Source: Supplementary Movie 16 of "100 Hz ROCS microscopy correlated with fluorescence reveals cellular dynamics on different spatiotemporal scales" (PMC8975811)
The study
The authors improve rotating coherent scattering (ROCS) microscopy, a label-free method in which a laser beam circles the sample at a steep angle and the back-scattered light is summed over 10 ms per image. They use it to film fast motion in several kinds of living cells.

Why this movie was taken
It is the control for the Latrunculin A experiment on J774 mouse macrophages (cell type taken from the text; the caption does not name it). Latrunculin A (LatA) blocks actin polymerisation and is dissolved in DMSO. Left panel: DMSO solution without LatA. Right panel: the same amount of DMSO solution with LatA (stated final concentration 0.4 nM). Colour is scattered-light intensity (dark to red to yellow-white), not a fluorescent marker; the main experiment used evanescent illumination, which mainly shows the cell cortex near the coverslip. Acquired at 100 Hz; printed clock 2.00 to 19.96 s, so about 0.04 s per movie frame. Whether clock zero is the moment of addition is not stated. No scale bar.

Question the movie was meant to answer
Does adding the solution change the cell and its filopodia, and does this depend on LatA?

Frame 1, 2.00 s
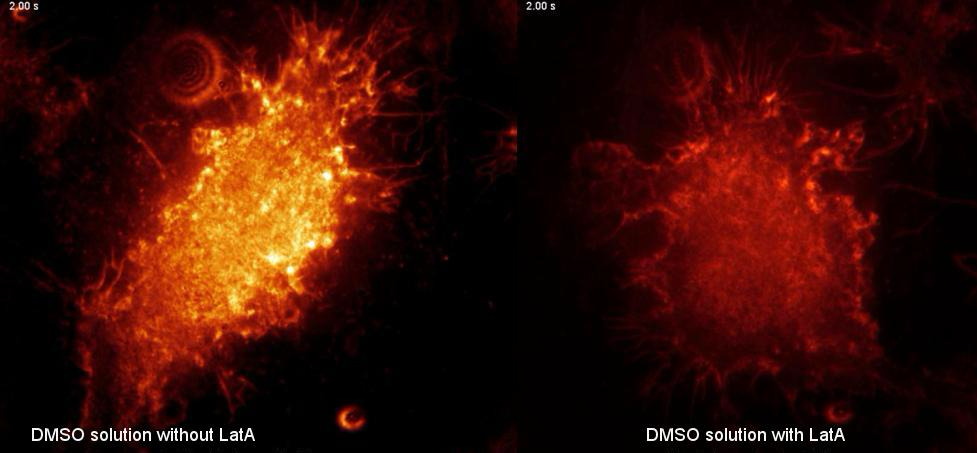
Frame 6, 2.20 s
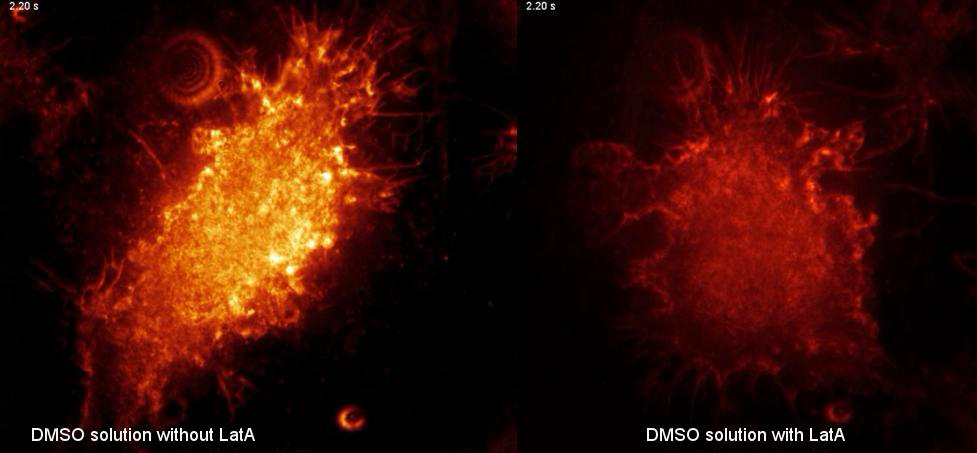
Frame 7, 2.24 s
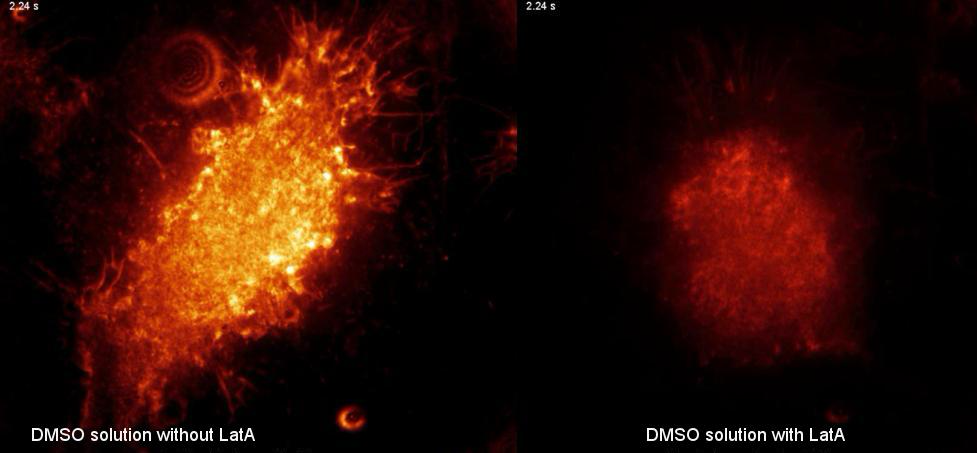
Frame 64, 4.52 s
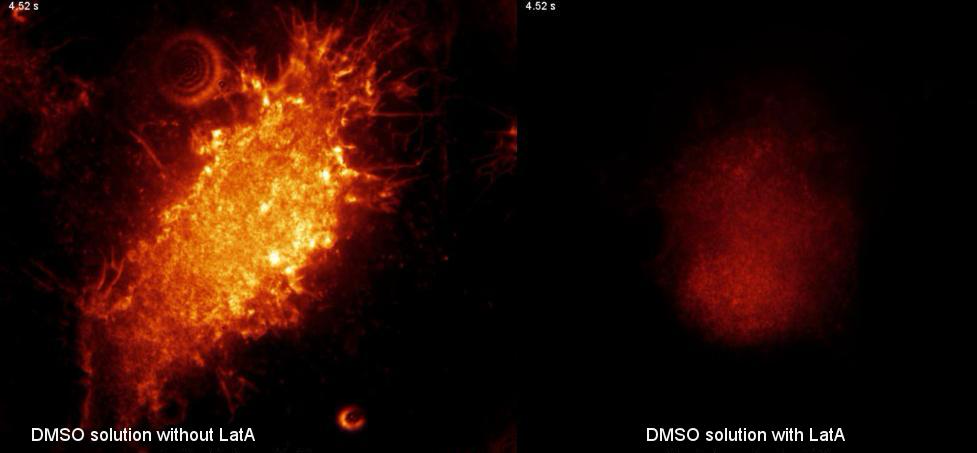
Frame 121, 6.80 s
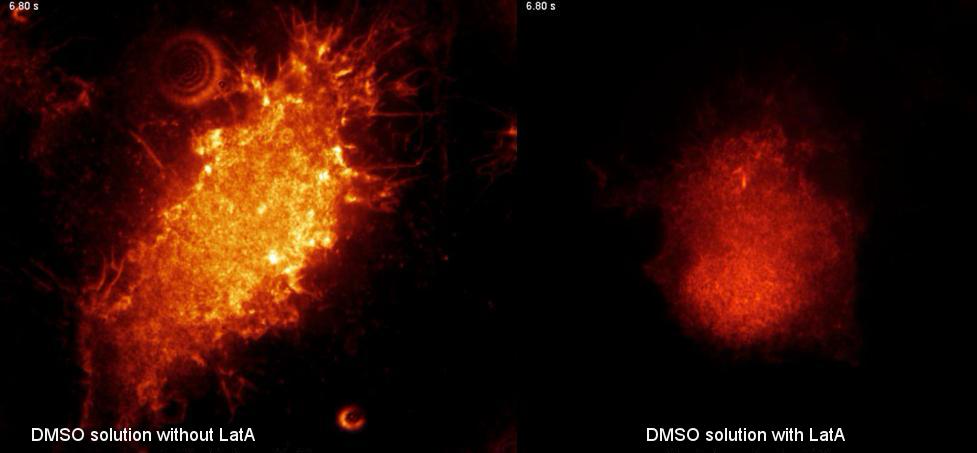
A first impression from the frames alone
The margin is sharp without its filopodia about a quarter of a second after the disturbance. Seen: at 2.20 s the cell has a basal fan and ragged, curled flanks. At 2.48 s its margin is sharply defined again, with the flank corner, the basal corner and inward-curving arcs of the final outline already present, but the basal fan is not seen. Blur alone does not explain a crisp margin lacking its filopodia. Established: subunit loss from filaments is far too slow to remove a fan in this time. Inference: either the detected layer briefly lay above the glass-bound filopodia, or a flow or pull bent or tore the thin processes away mechanically. This brief sharp moment tests real loss better than the long dim period.

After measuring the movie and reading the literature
Vanishing filopodia are mainly an optical dropout
In one macrophage the edge does look clear with no basal filopodia about a quarter of a second after a disturbance, but marks that seem to belong to the microscope vanish in the same 0.08 s and much of the filopodial pattern later reappears in its old place, so mainly its visibility, not the filopodia, was lost.

The decisive controls do not exist here: no blank coverslip, focus record, membrane dye, or solvent run with a visible disturbance. The physical cause is therefore untested.

What is seen is real. In this one cell the basal fan is present at 2.20 s and almost absent from 2.28 s; at about 2.32-2.48 s fine detail returns without it. Blur alone does not give that picture. The top fan remains partly visible.

The inference that this sharp moment tests real loss does not hold. A ring and a crescent sit at nearly the same places in both panels although the cells differ (joint match 0.87, best at other offsets 0.51). They most likely belong to the microscope. In the LatA panel they collapse in the same one or two frames as the fan and a second cell's processes. Later the fan, top fan, right-hand neighbour processes, ring and crescent recover in place, the fan within 2 pixels. That meets the reader's refutation criterion in substance, with contrast still incomplete. Display clipping adds to the effect: offset and clipping alone reach correlation 0.88 with frame 8, but miss the fan's full loss and the brightened sheet.

Two of two independent LatA events behave this way. In Movie 15 the ring falls with the adherent filopodia and the body stays bright. Weak filopodial pattern persists in place at the darkest time, and the paper's own edge-enhanced Fig. S7c shows it too, with the ring gone and later back in panel a.

Several measurements go against a purely optical reading. In Movie 15 the ring recovers to 0.71 but left and bottom filopodia only to 0.28 and 0.37. Its neighbour does not fade in step. In Movie 16 flank ruffles and left sheet return changed. Some real remodelling is thus possible, and the paper's version, backbones retracting inside lasting membrane tubes, also predicts faint persisting edges. It does not predict vanishing instrument marks or specks.

The paper reports retraction at up to 5 um/s and no visible effect of DMSO. The single DMSO panel shows no change in ring or crescent, so it did not undergo a comparable optical disturbance and cannot separate drug from delivery.

I put about 0.8 on a mainly optical dropout. A high-index DMSO plume and coverslip movement are both guesses; frame 7 blur favours movement, unblurred fading in Movie 15 favours index. For these two events, sub-second disappearance should not by itself be read as loss. Next: injection over fixed beads with a focus lock and membrane fluorescence.

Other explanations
(1) Refocus above glass-bound filopodia (reader's first option): a subclass of the above, about 0.3 of the total. For: frame 7 blur, in-place return in Movie 16. Against: filopodia in Movie 15 fade with little visible blur. (2) Flow bends or tears the fan off: about 0.05. Against: fan pattern returns within 2 px, and no sweep seen at 25 Hz. The 100 Hz frames of this cell were not available. (3) LatA-driven loss or retraction of actin backbones inside persisting membrane tubes (the paper's reading): about 0.12. For: seen only with LatA (2 of 2 against 0 of 1 DMSO panel); persisting faint edges in Fig. S7c also fit it; incomplete filopodial recovery in Movie 15. Against: ring, crescent and specks go too; the authors' depolymerisation ceiling is 27 nm/s against 5 um/s. (4) Splice or gain change alone: about 0.03. An offset-and-clip model reaches 0.88 but cannot blur frame 7 or move a bright patch across frames 9-11.

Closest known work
Nearest: PMC8975811 (passages and figures opened): same event class and the persistence of whole filopodia already stated; it reads the loss as actin retraction. What is left as new is only the optical check: shared ghosts vanish and return with the filopodia. PMC4964612 (passages opened): TIR-ROCS contrast comes from local refractive-index change in the evanescent layer with the reflected beam blocked; makes dropout plausible, does not describe it in passages read. PMC12100722 (passages opened): ROCS contrast depends on angle around the critical angle; nanoparticles, no cells or injection. PMC5299216 (abstract only): submicromolar LatA slows retrograde bead motion. PMC8869329 (abstract only): spurious bulk-index effects in plasmonic sensing, another technique. 8 searches found no paper on this dropout in ROCS.

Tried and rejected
Edge widths on four fixed lines: noisy. Whole-panel phase correlation at onset: shift under 1 px, no stage jump. Movie 12 'empty haze' projection: unstable. Late fan amplitude exceeds 1 from leaking body light, so local log-contrast correlation used instead. Movie 8 ring: similar, but different crop and scale, not counted. Constant offset plus clipping as the whole explanation: rejected, though it explains a good part. Claim that the dropout is equal over the field: rejected by the Movie 15 neighbour.

